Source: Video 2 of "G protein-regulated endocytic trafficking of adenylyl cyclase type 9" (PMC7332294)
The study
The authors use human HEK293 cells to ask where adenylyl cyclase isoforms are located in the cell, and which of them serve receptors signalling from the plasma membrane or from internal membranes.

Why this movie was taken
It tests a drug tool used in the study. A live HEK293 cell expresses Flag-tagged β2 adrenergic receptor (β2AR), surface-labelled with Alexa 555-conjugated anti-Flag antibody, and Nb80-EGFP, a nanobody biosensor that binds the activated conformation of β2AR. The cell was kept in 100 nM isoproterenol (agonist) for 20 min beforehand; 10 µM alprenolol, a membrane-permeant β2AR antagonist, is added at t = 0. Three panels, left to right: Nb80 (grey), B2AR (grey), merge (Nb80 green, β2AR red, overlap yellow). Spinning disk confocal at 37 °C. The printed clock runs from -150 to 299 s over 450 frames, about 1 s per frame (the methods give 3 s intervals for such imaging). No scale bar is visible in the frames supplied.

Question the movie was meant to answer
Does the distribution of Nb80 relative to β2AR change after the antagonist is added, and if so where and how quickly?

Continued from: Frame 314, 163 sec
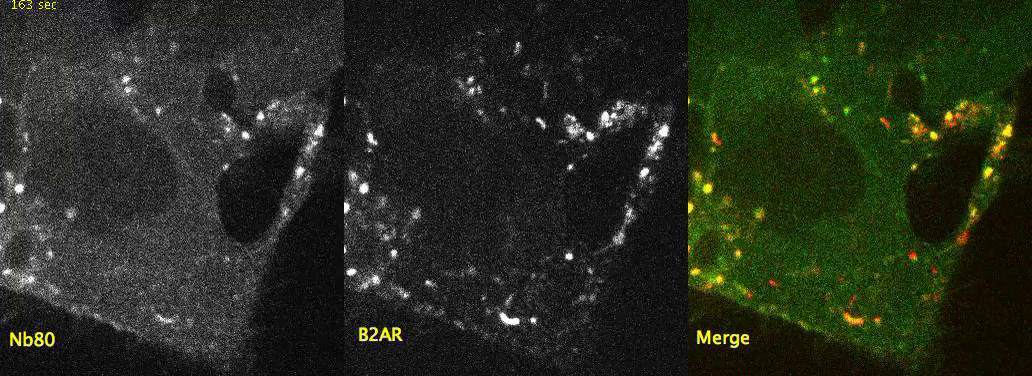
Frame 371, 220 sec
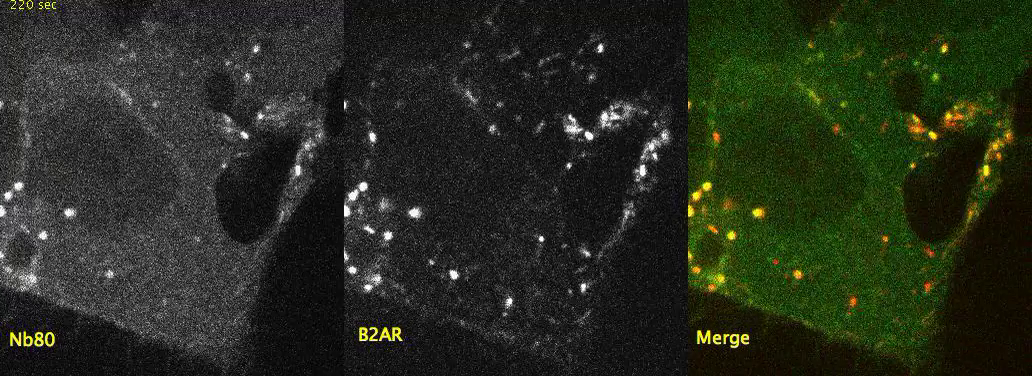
The β2AR is largely inactivated at the surface and on small carriers by 220 s, but many endosomes still hold active receptor. Diffuse Nb80 is approaching a plateau, some 50–60% above its pre-drug level, while the nucleus keeps filling, to nearly 50%. The Nb80 line along the lower edge sinks almost into this brighter cytosol although a β2AR line remains, as expected for surface receptor losing its active state.

Below left of the nucleus, an endosome that was dim in both signals stands out from 201 s and keeps strong Nb80. A round one in the lower cytoplasm, in focus around 170 s and again by 192 s, carries less Nb80 relative to receptor. Several left endosomes stay Nb80-rich. Entry into focus or receptor gathering probably explains the brightening, not reactivation.

The rod near the lower edge bends with some Nb80 along it at 182 s, turns upright, breaks up or defocuses around 201 s, and is a compact receptor spot with almost no Nb80 by 220 s. Along the strip bordering the dark gap, Nb80 fades more than receptor, leaving one bright spot. Spots at the presumed contact stand out at 192 s in both signals, with no regain of Nb80 relative to receptor, then give way to a line.

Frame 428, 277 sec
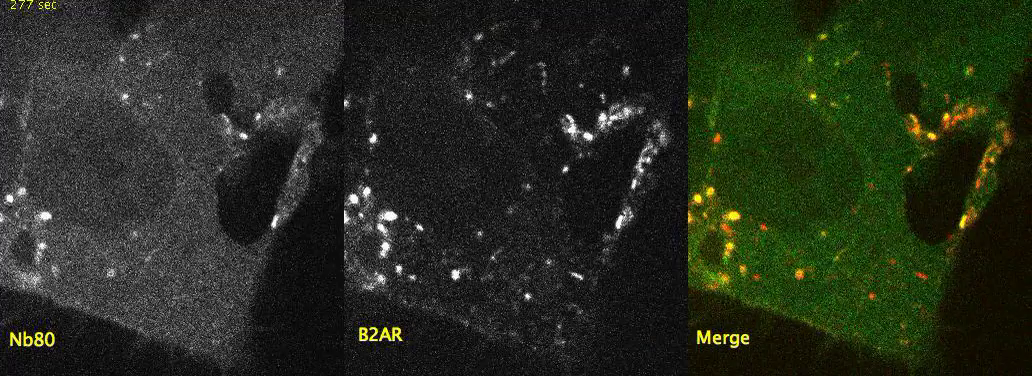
Β2AR remains active on the larger endosomes 277 s after alprenolol, while many smaller compartments hold receptor with little Nb80. Diffuse Nb80 has nearly levelled off in the cytoplasm, about 60% above its pre-drug level, and the nucleus catches up to about 70%, so it stands out less. Inactivation is therefore broad but stops short of these endosomes.

The endosome below left of the nucleus drifts slowly into the left group and keeps strong Nb80, so moving between neighbours does not require inactivation. In the strip bordering the dark gap, an Nb80-rich endosome stays almost still until about 258 s. Probably the same one then runs to the lower end by 277 s, a stop-and-go pattern typical of motor-driven transport.

The round lower-cytoplasm endosome leaves and regains focus around 248 s. From 268 to 275 s it carries about as much Nb80 relative to receptor as at 220 s, and the weaker signal at 276–277 s resembles its earlier brief dips. Nearby receptor rods and spots are nearly Nb80-free, though similar carriers existed before the drug.

The thin Nb80 line at the presumed contact is clearest at 230 s, then faint among the spots but not gone.

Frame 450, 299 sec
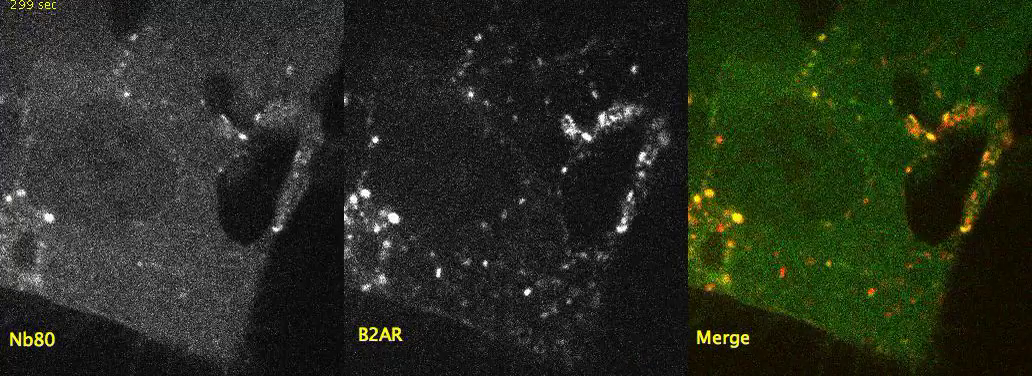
The β2AR population ends the movie broadly but incompletely inactivated, 299 s after alprenolol. Diffuse Nb80 stays on its plateau, 50–60% above the pre-drug level, and the lower cytoplasm has many receptor spots but almost no Nb80. Two or three large endosomes left of the nucleus still hold bright Nb80, and weaker spots persist at the presumed contact.

The round endosome in the lower cytoplasm keeps some active receptor until it is lost. Its Nb80 nearly vanishes at 283–284 s but is back at 285–286 s, so that dip is not inactivation. Both signals then fluctuate and fade by 299 s, which suggests loss of focus or breakup.

An Nb80-poor rod has left the left group's border by 284 s and travels toward the lower edge, faster after 288 s, probably on a microtubule.

The persistence could reflect slow agonist release: in other work, an agonist-bound β2AR–Nb80 complex closes a lid over the binding pocket that slows ligand dissociation (PMC8715506). The probe may thus delay the very reversal it reports. Nb80 leaving receptor while the cytosol fills supports alprenolol reversing activation inside the cell, though this cell alone does not show complete antagonism.

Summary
Isoproterenol-bound β2AR adopts an active conformation that couples to Gs, and in other work it can signal from endosomes after internalisation. Nb80-EGFP reports that conformation. From -150 to -26 s, Nb80 marked most large β2AR endosomes and lined the lower edge and a presumed cell–cell contact, while some small carriers stayed Nb80-poor. Endosomes docked, crowded and ran across the cytoplasm, probably along microtubules. After alprenolol at 0 s, little changed through 66 s. Nb80 then moved from receptor to cytosol: diffuse Nb80 rose from about 85–100 s, was halfway up near 120–130 s and had nearly levelled off by about 190 s, 50–60% above its pre-drug level. The neighbour bordering the dark gap rose by about 80%. The nucleus lagged, halfway near 200 s, probably because the probe enters it slowly. A third cell with few β2AR endosomes in view stayed level, so neither laser, display nor bleaching made the rise. By 299 s the Nb80 line at the edge had almost merged into the cytosol although receptor label remained, the contact line was roughly halved, and bright Nb80 persisted mainly on a few large endosomes.

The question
Yes, the distribution changes. Nb80 leaves most β2AR compartments and refills the cytosol while receptor stays on endosomes. Relative to receptor, Nb80 on spots in the lower cytoplasm fell from about 0.66 in the 50 s before the drug to 0.26 in the last 30 s, in the strip bordering the dark gap from 0.86 to 0.47, and at the contact from about 2 to 0.7 (display units). The left group as a whole fell from about 0.85 to 0.5, though its brightest members changed little. The onset is delayed by about 85 s and the change then runs for about 100 s. Surface lines faded no sooner than endosomal Nb80, so crossing the endosomal membrane does not look limiting; drug mixing and agonist release may be. In the companion movie with CGP12177, endosomal Nb80 relative to receptor stayed at 0.87–0.93 throughout, so drug addition and imaging alone do not strip endosomes. The movie supports alprenolol reversing activation inside the cell, but not completely within 5 min. Cautions remain: lower-cytoplasm spots had already drifted from 0.86 to 0.66 before the drug, endosomes leave focus, and this is one field.

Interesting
First, β2AR carriers lacked Nb80 before antagonist (-150 to -26 s), beside Nb80-rich ones. They may hold inactive receptor, or receptor blocked by arrestin or otherwise inaccessible to Nb80. I am confident of the contrast, but not of its cause. Simultaneous two-colour imaging with arrestin, a Gs or mini-Gs probe, and Rab or retromer markers could test it.

Second, large endosomes kept Nb80 while smaller compartments lost it. One below left of the nucleus fell only from about 0.9 of its receptor signal at 122 s to about 0.77 at the end, and one in the strip kept about 0.8 to 256 s. Dense receptor may favour Nb80 rebinding, or Nb80 itself may hold agonist in place: agonist-bound β2AR–Nb80 forms a lid that slows ligand release (PMC8715506). Saturated display on the brightest endosomes could also hide loss. I am moderately sure of the unevenness. Unsaturated volumetric imaging with varied Nb80 expression and a vehicle control would help.

Third, short receptor rods pivoted and bent with little travel, as if anchored (for example 122–163 s). They may be recycling tubules, though tilting through focus is possible; confidence is low. Fast 3D imaging with SNX27 and microtubule markers, plus nocodazole, could test this.

